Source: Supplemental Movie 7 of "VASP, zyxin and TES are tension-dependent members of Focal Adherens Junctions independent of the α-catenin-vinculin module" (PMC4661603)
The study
The authors image human umbilical vein endothelial cells (HUVECs) and MDCK epithelial cells to ask how actin-associated proteins are distributed at cadherin-based cell-cell junctions, and whether mechanical tension matters for this.

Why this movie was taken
It is the vinculin recording in a set of live films in which the Rock inhibitor Y-27632 (10 µM), used to lower actomyosin contractility, is added to HUVECs. Left panel: p120-catenin (label p120), a core cadherin complex protein used as the junction marker. Middle: eGFP-vinculin. Right: merge, p120 red and vinculin green. The shared legend names mCherry-α-catenin as the marker, but the frame label and main text say p120; its red tag is not stated. The text says HUVECs were pre-treated with thrombin for 5 min; whether that falls within this film is unclear. Live widefield microscopy, 37 °C. The printed clock (h:min:s) runs from -00:33:30 to 00:31:30, about 30 s per frame, with Y-27632 added at 00:00. No scale bar.

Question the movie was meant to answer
Do the distributions of vinculin and p120-catenin at cell-cell junctions change after Y-27632 is added, and if so, how and how fast?

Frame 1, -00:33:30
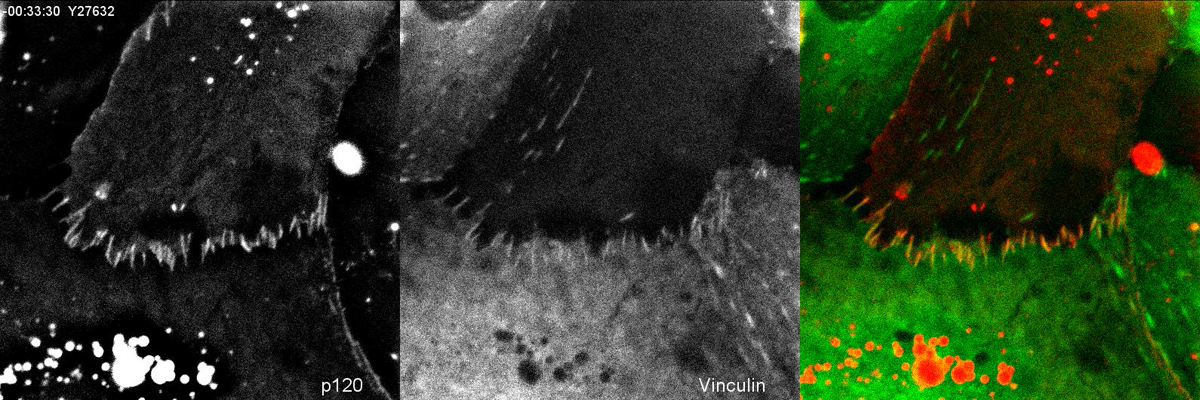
These are endothelial cells in a monolayer, held together by VE-cadherin. p120-catenin binds the cadherin tail and helps keep it at the membrane, while β- and α-catenin link it to actin. From other work, pulling by actomyosin opens α-catenin and exposes a site for vinculin, which reinforces the actin link. Rock sustains this pull by promoting myosin light chain phosphorylation. Y-27632 will therefore test whether vinculin, and the junction's shape, depend on continuing tension.

Thirty-three minutes before the drug, the border between the central cell and the cell below appears to be under pull. Its p120 is gathered into finger-like bundles roughly perpendicular to the border, and vinculin lies along the same fingers, the arrangement of focal adherens junctions. Such fingers probably form where radial actin bundles pull on cadherin clusters; thrombin may have contributed, but its timing is unclear. The border at lower right instead carries a thin, continuous p120 line without matching vinculin, suggesting lower perpendicular load. Vinculin streaks lacking p120 are probably focal adhesions to the substrate, a second tension-dependent pool.

Vinculin expression differs between cells, low in the central cell and high below, so junctional vinculin may come mainly from one side. The very bright p120-channel blobs are probably intracellular vesicles or aggregates, not junctions.

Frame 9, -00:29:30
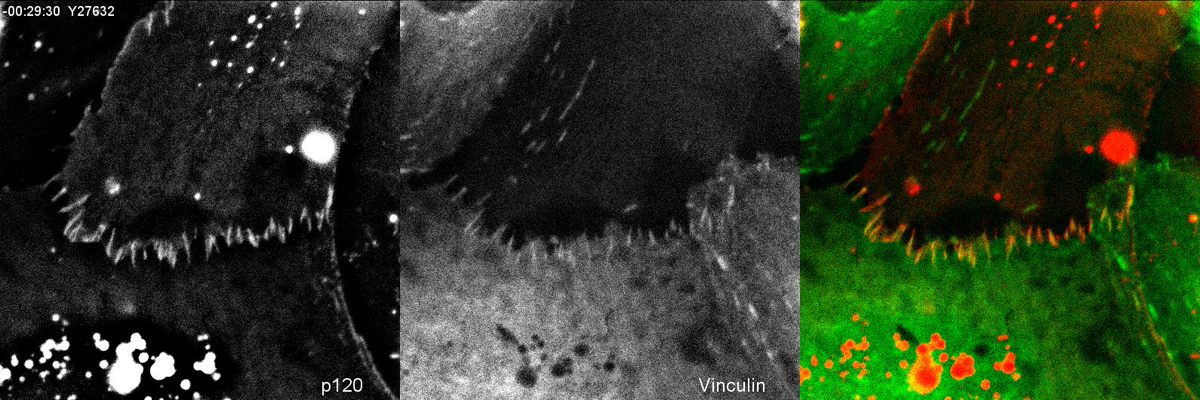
The pulled border holds its shape through four more minutes of baseline, so the cells appear to keep it under a roughly steady load. Its p120 fingers remain perpendicular to the border with vinculin along them, and no sustained loss of either protein stands out. The junction still remodels locally: at its right end, several parallel p120 fingers draw together into fewer, tighter bundles within about two minutes, probably as neighbouring cadherin clusters merge or their actin bundles converge. Vinculin streaks under the central cell also persist, consistent with stable, loaded focal adhesions.

The small p120-channel bodies in the central cell change position between frames, as expected of vesicles carried through cytoplasm. The cluster in the lower cell coincides with gaps in cytosolic vinculin, supporting an intracellular location. The largest round body, however, crosses from the neighbour's side over the central cell's edge without visibly deforming it, so contrary to my earlier note it probably lies above the monolayer, perhaps as a cell fragment.

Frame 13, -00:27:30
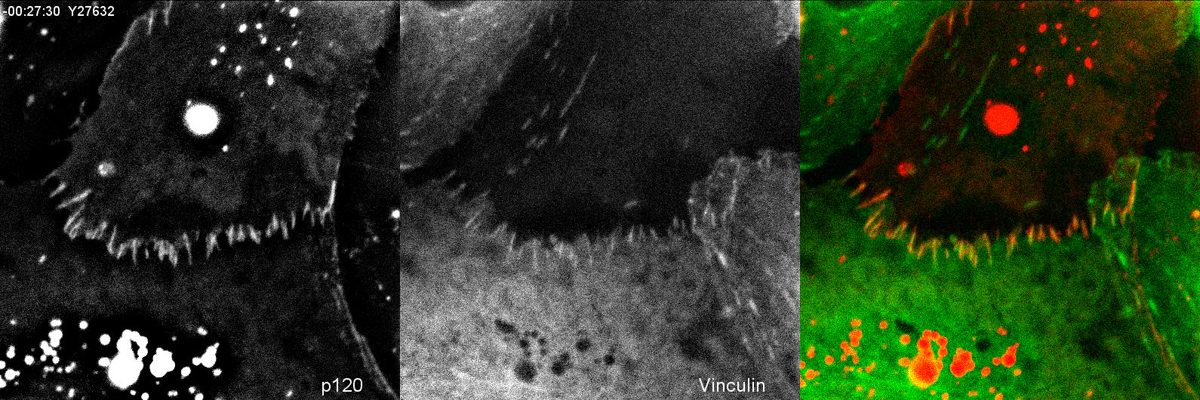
The cells keep the border loaded through another two minutes of baseline, without visible loss or reorientation of its focal junctions. Nearly every p120 finger can be followed individually, still perpendicular to the border, with vinculin along it. If tension recruits vinculin here, steady actomyosin pull would explain this stability, although individual molecules could exchange without changing the pattern. At the three-cell corner, the straight p120 bundle persists and its base joins the adjacent fingers slightly more smoothly, a small change compatible with continued local clustering. The vinculin streaks under the central cell also hold their positions, so its substrate anchorage appears equally stable.

The movement is mostly away from the junctions. The large round body travels across the central cell in uneven steps, while the streaks beneath it stay put. This still fits a body above the monolayer, but transport inside the cell cannot be excluded.

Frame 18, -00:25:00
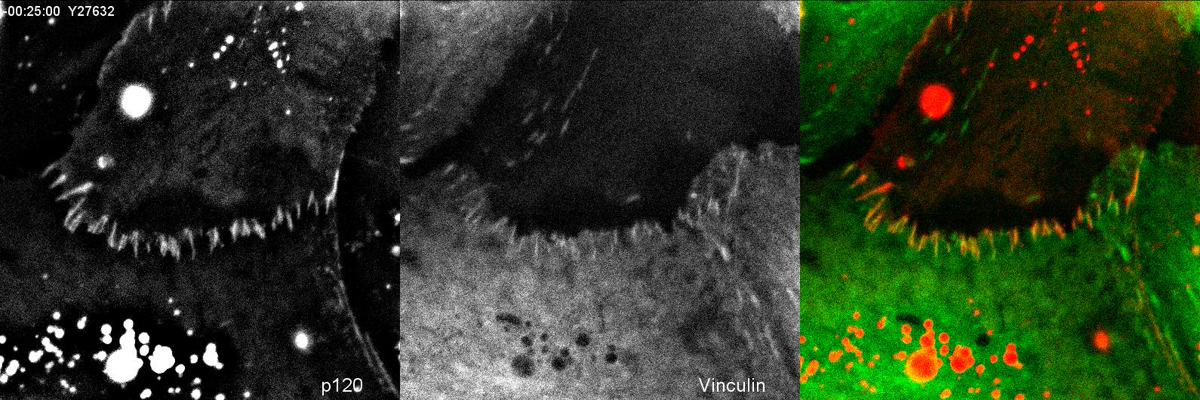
The lower endothelial cell now spreads a rounded, vinculin-containing lobe over or under the central cell's corner, while the border between them stays assembled. Over two and a half minutes the p120 fingers keep their number and direction, and vinculin still lies along most of them, so the cadherin clusters appear to stay loaded. At the left end the new lamella fills the dark spaces between the fingers, so vinculin there stands out less although the p120 fingers remain. Protrusion is probably gaining slightly on retraction at this corner. The vinculin streaks under the central cell persist, though dimmer than at the start, so its substrate anchorage holds but is not strictly constant.

Faint oblique striations become easier to see in the central cell's diffuse p120, roughly parallel to those vinculin streaks. They may mark stress fibres excluding cytosolic p120, though a small focus change could also reveal them.

The large round body moves on in uneven steps. A smaller body appears abruptly over the lower cell, blurs, then sharpens again without leaving a gap in cytosolic vinculin, unlike the clustered bodies there. It probably moves through the focal plane above the cell, making a similar location for the large body more plausible.

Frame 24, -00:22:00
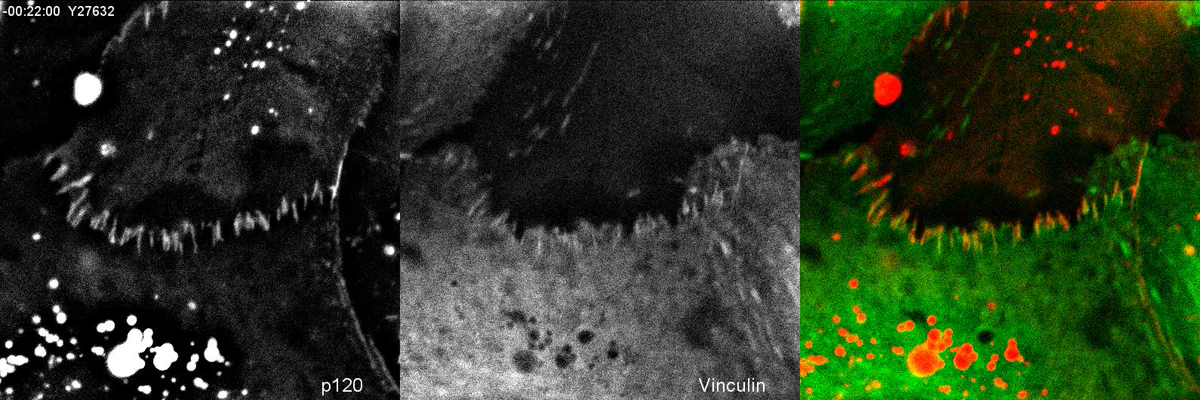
The lower endothelial cell keeps spreading its left lobe against the central cell, and the border creeps slightly toward the central cell. The p120 fingers stay perpendicular with vinculin along them, but the middle of the row sits a little closer to the central cell than five minutes ago and its tips reach less far into the lower cell. The neighbour's lobe at the right end also reaches further over the central cell than at the start. The lower cell and its neighbour are probably contracting gently, so protrusion slowly gains ground while the cadherin clusters stay assembled.

Vinculin at the border has stayed nearly constant for more than eleven minutes, so a sudden gain or loss would stand out. The streaks under the central cell keep their positions but have lost some brightness, through slow adhesion turnover or bleaching.

Small p120-channel bodies keep moving. One in the central cell shifts toward the lower border and then nearly stops, compatible with run-and-pause vesicle transport. Another bright spot passes the finger tips without altering them. The large round body moves quickly to the central cell's edge, then stays there for about 90 seconds, perhaps caught on the surface. The body over the lower cell shifts, blurs and disappears without opening a gap in vinculin, which supports a position above the monolayer.

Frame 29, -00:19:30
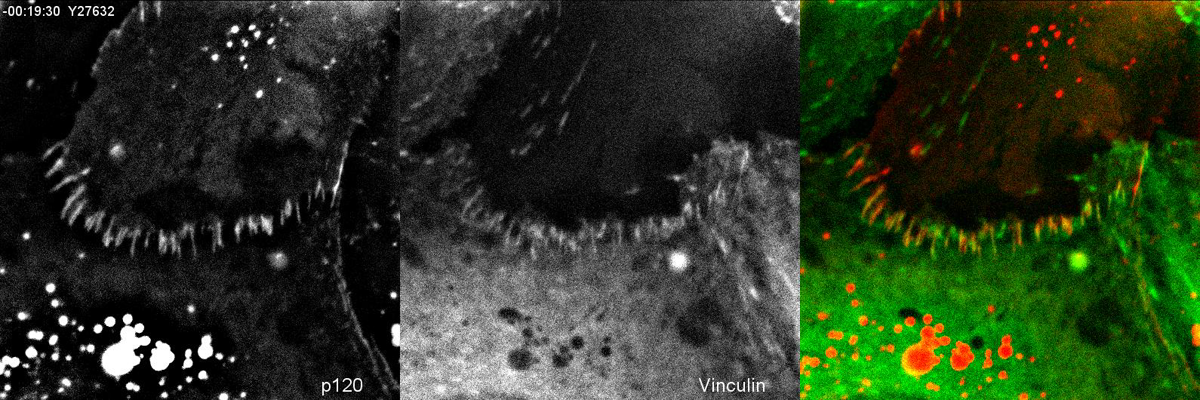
The endothelial cells abruptly change state at about -20:30, probably toward stronger contraction. Vinculin clusters along the border brighten by about 30% within a minute, while the p120 fingers change by only a few percent and the texture of the cell body is unchanged, so a focus change alone is an unlikely cause. The slow creep of the row toward the central cell reverses, and its finger tips begin to move into the lower cell. The lower cell's left lobe starts to withdraw, and the neighbour's right lobe becomes more notched with sharp vinculin streaks at its edge. Stronger actomyosin pull would explain all of these together. The central cell's substrate streaks also brighten slightly.

The trigger is not labelled. The field shifts sideways at the same moment, the large round body vanishes within 30 seconds, and new drifting bodies appear, as if liquid had been added. Thrombin is a good candidate, because it drives Rho-dependent pulling and focal junctions in endothelium [PMC5219012], but this movie does not show what was added. The frames after -20:30 should therefore not be treated as untouched baseline.

A vinculin-bright body with weak p120 signal passes over the central cell and within a minute is over the lower cell. It is probably drifting debris, so its brightness is not vinculin recruitment.

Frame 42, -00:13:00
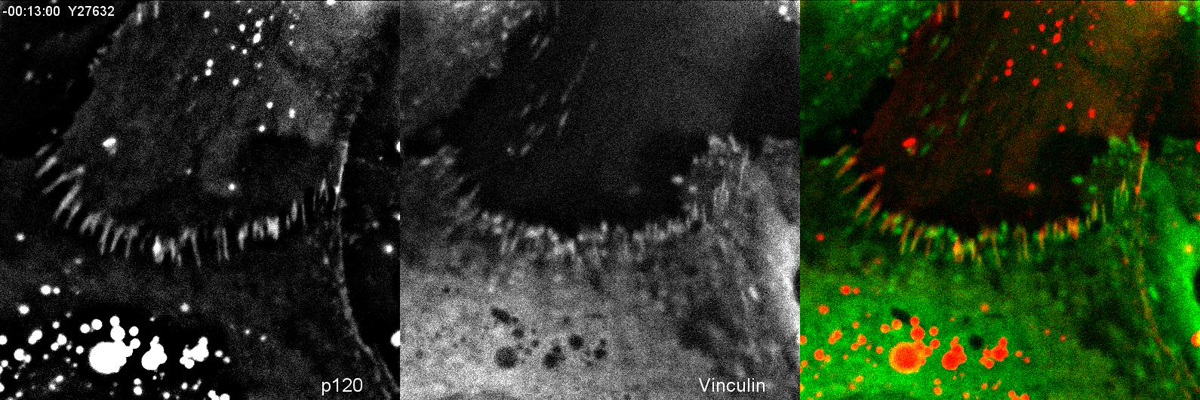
The endothelial cells keep strengthening their vinculin adhesions along this border, and the lower cell pulls the junction toward itself. Vinculin clusters brighten further over these six minutes while p120 stays nearly constant, so the cells add vinculin without adding visible cadherin complex. Much of the new vinculin forms spots between the fingers or at their central-cell ends rather than along them, so these are probably focal adhesions of the lower cell's margin as well as junctional sites. The p120 finger tips advance into the lower cell, leaving the row deeper and more unevenly spaced. In other endothelial recordings, focal adherens junctions move toward the cell that pulls harder [PMC4947187], which fits an excess of pull from the lower cell here.

The lower cell's left lobe continues to shrink back, and the neighbour's right lobe draws back a little more before slowing, with short vinculin streaks staying put as if holding it. At the lower-right border, two p120 strands draw closer into what looks like one line, probably as the overlap between the cells narrows. A small vinculin-poor spot appears behind the right-hand fingers and persists; it could be a vacuole or a tiny opening, but the fingers beside it hold.

In the central cell, the p120-channel vesicles spread out from their cluster, and one wanders near the border without altering the fingers.

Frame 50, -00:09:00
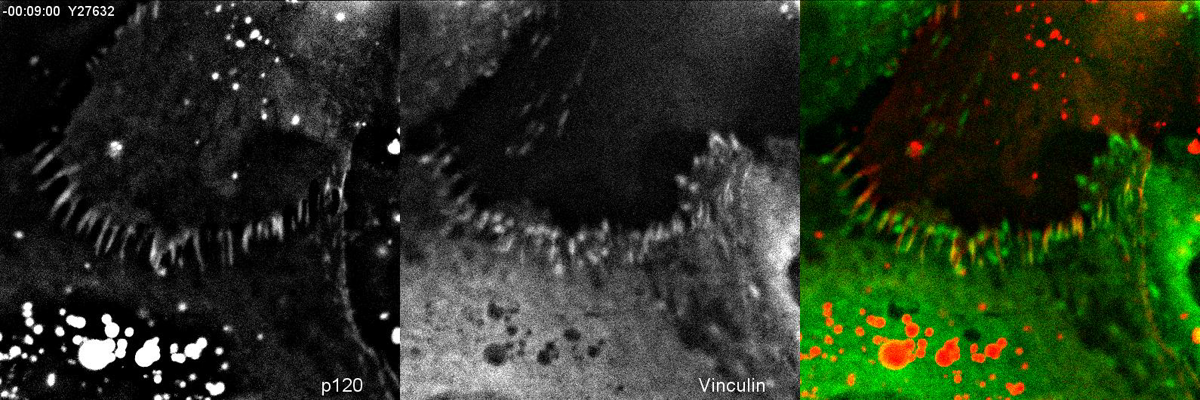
The endothelial cells extend the vinculin build-up to the left end of the border, where clusters brighten by about a third in these four minutes while the p120 there dims slightly. Dark spaces widen between these fingers as the lower cell's margin draws back, so the margin now hangs between vinculin-rich points. This is what stronger contraction acting on anchored sites would produce; as p120 does not brighten with it, a focus change is a poor explanation. Along the rest of the row, vinculin spots also become more discrete and lie beside many p120 fingers.

Near the middle of the border one focal junction reorganises. The brightest p120 finger starts as a compact patch, then lengthens into the lower cell as its signal shifts toward the tip, and by the end is slimmer, with a p120 spot at its tip. A vinculin spot travels with it: it elongates away from the row, separates, and ends at the same place as the p120 spot. Cadherin clusters and vinculin probably slide together on actin pulled into the lower cell. Because the spot carries both proteins, an ordinary passing vesicle is less likely.

Neighbouring fingers keep their direction. The central cell's substrate streaks persist but are dimmer, so vinculin does not strengthen equally at all adhesions.

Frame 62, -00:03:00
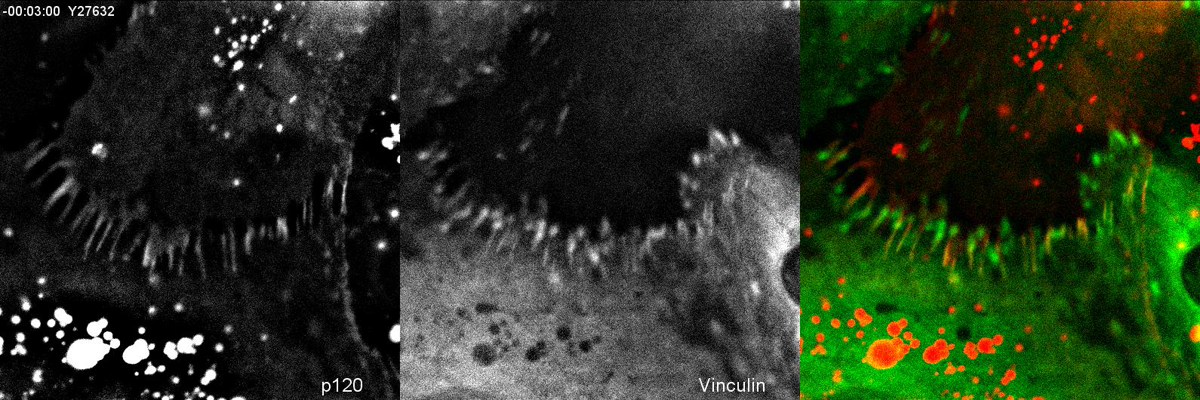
The endothelial cells stay strongly contracted, with vinculin clusters reaching a high plateau along the row and still brightening at its left end. The p120 fingers become longer and slimmer, their tips reaching further into the lower cell than at any earlier time, while their p120 signal falls. The same cadherin material is probably stretched along lengthening actin bundles, although bleaching can also lower the signal. Many of the brightest vinculin spots sit between the fingers, where the lower cell's margin meets the central cell, so they probably include focal adhesions.

The mid-border finger carries a beaded p120 tail for several minutes. By the end a small p120 spot lies beyond its tip in the lower cell, with a vinculin spot at the same place throughout. A fragment of junction pulled off on actin would carry both proteins; internalised cadherin would not be expected to keep vinculin. The spot is rounder and softer than the fingers, so a body lying above the cell remains possible.

Faint p120 builds up behind the row on the central cell's side, with faint vinculin in the same area, perhaps a small overlapping lamella. At the right end, looped p120 strands straighten into parallel fingers. The central cell's substrate streaks persist, but below their starting brightness.

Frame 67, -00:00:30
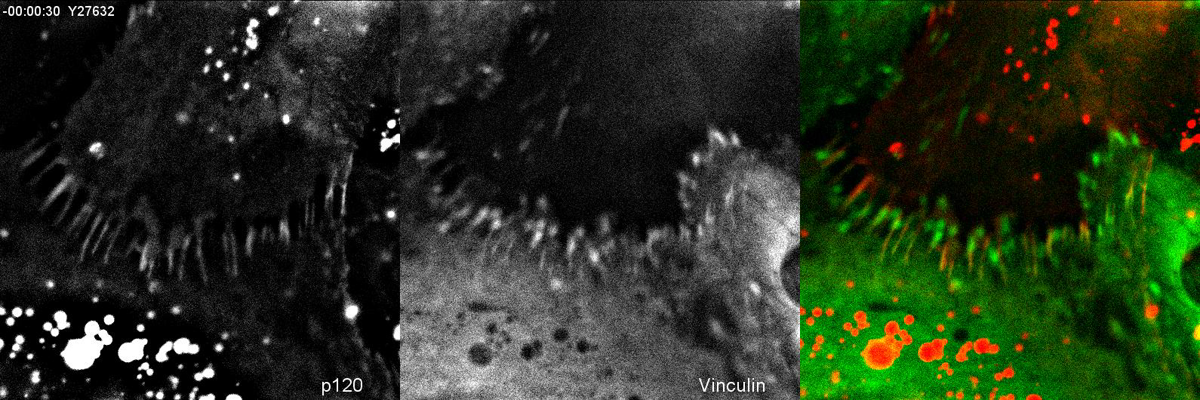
The endothelial cells reach the last frame before Y-27632 in their most contracted state so far. The p120 fingers remain perpendicular to the border and extend deeper into the lower cell than at the start, vinculin clusters along the row are at their plateau, and the central cell's substrate streaks are dimmer but present. The test therefore starts from a junction that has been gaining vinculin and length since about -20:30, not from a resting one. Neither that change nor the slow drift before it removed vinculin quickly, so a rapid loss after the drug would still exceed anything seen so far.

Slow junction remodelling continues mid-border. The faint p120 behind the row gathers into a curved strand over the brightest finger, while a p120-poor gap to its left becomes clearer. Membrane overlap or cadherin clusters are probably being drawn together between pulling sites.

The spot beyond that finger, positive for both p120 and vinculin, stays near its tip for the whole interval. It may be a detached bit of junction still anchored to actin, though a body resting above the cell could look similar.

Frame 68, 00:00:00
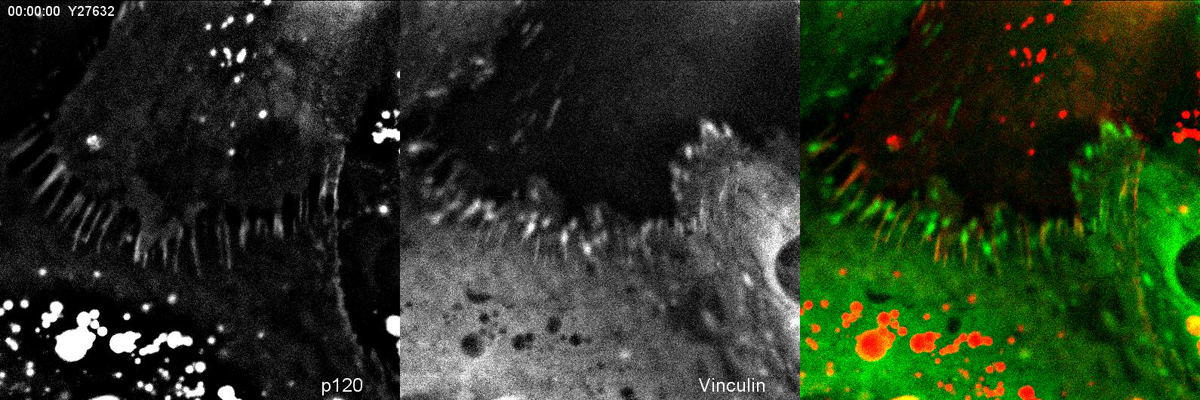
The endothelial cells still carry their load as Y-27632 goes on: the p120 fingers remain perpendicular to the border at almost full length, vinculin clusters beside and along them stay bright, and the central cell's substrate streaks persist. This is as expected, since the drug must still enter, block Rock and let myosin light chain phosphorylation fall. The whole field shifts by a similar amount in both channels, probably from handling the dish, so this displacement is not a contractile response.

Mid-border, the curved p120 strand becomes a broader, diffuse patch, and faint vinculin signal fills the same area over the vinculin-poor central cell. The lower cell has probably pushed out a thin lamella that overlaps its neighbour. A trace of it was present before, so it continues earlier remodelling rather than marking a drug effect, although a small focus change may sharpen it.

The spot beyond the brightest finger disappears from both channels within 30 seconds, while the finger itself is unchanged. Loss of both signals together during handling suggests a loosely held body that moved away or left the focal plane, so an actin-anchored junction fragment now looks less likely.

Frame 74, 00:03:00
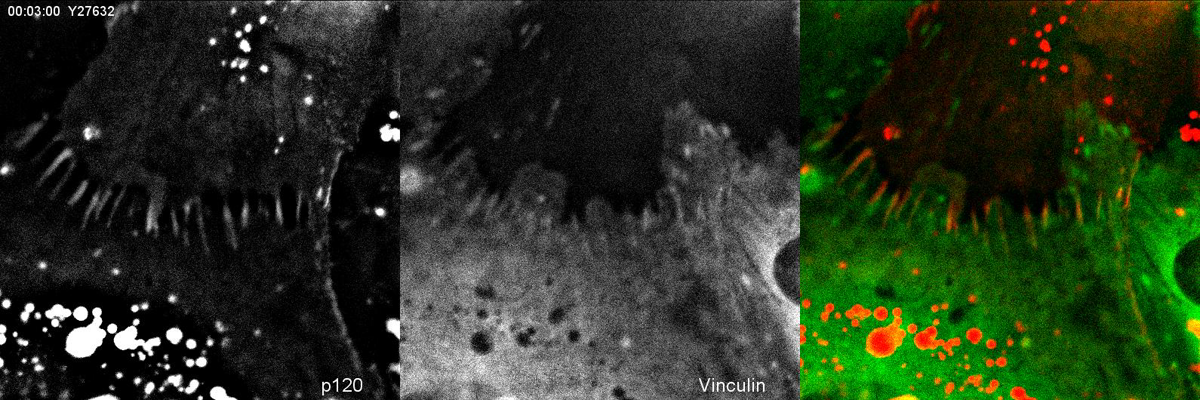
The endothelial cells are now losing vinculin clusters and releasing the junction at the same time, the first clear response to Y-27632. Vinculin clusters along the border are still bright at 30 s, have lost about half of their excess signal between 1 and 1.5 min, and are mostly faint by 3 min. The p120 fingers stay sharp and perpendicular, so focus loss cannot explain it. Vinculin probably returns to the cytosol as myosin pull falls.

The whole p120 row also slides back toward the central cell, beginning within the first minute. By about 3 min its finger tips are back where they lay before -20:30, so an advance that took twenty minutes is undone in about three. This looks like elastic recoil of an anchored junction once the lower cell stops pulling, not cadherin loss.

The bright vinculin spots between the fingers fade fastest, while thin traces along some fingers last longer; the spots are probably focal adhesions of the lower cell's margin. The central cell's substrate streaks fade more slowly, and a few persist.

The lower cell's lamella spreads as a rounded lobe over or under the central cell, with a smaller one beside it. The right-hand neighbour's notched margin also advances and loses its vinculin spots. Lower contractility probably lets protrusion outpace retraction, although the first lobe began before the drug.

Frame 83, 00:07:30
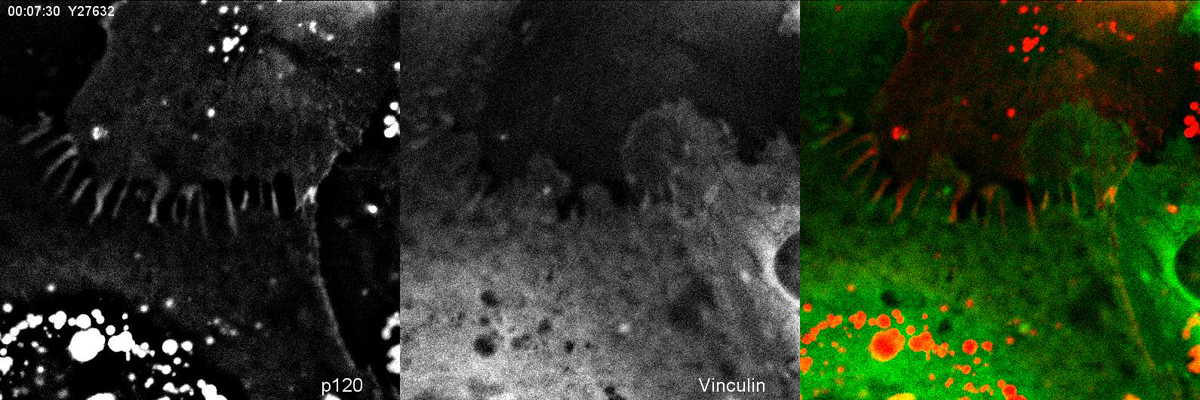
The endothelial cells have now lost most of their clustered vinculin while their cadherin junctions stay assembled and keep moving. The central cell's last substrate streaks, still visible at 4.5 min, are nearly gone by 7.5 min, and vinculin along the border reaches the level of the cytosol at about the same time. In HeLa cells, focal adhesions lose vinculin under Y-27632 with a time constant of 25–28 min [PMC3767655], so these streaks disassemble unusually quickly.

The p120 fingers persist and remain roughly perpendicular, but the row continues to slide toward the central cell, now more slowly and past its position before -20:30. Falling tension therefore removes vinculin and shifts the junction together, while the comb-like order of the fingers lasts longer. Two crossing p120 fingers at left join into one, which then thins and bends, and the brightest finger dims and curves, as expected of bundles going slack. Fingers also joined before the drug, so the merging alone is not specific evidence.

Loss of contractility probably favours protrusion: the right-hand vinculin-rich lamella spreads into a broad rounded fan across the central cell, and the central cell's left margin smooths out. The lower cell's left lobe, however, partly withdraws by 7.5 min. p120-poor gaps stay open between fingers; the fan crosses some of them, so these at least are not all openings through the monolayer.

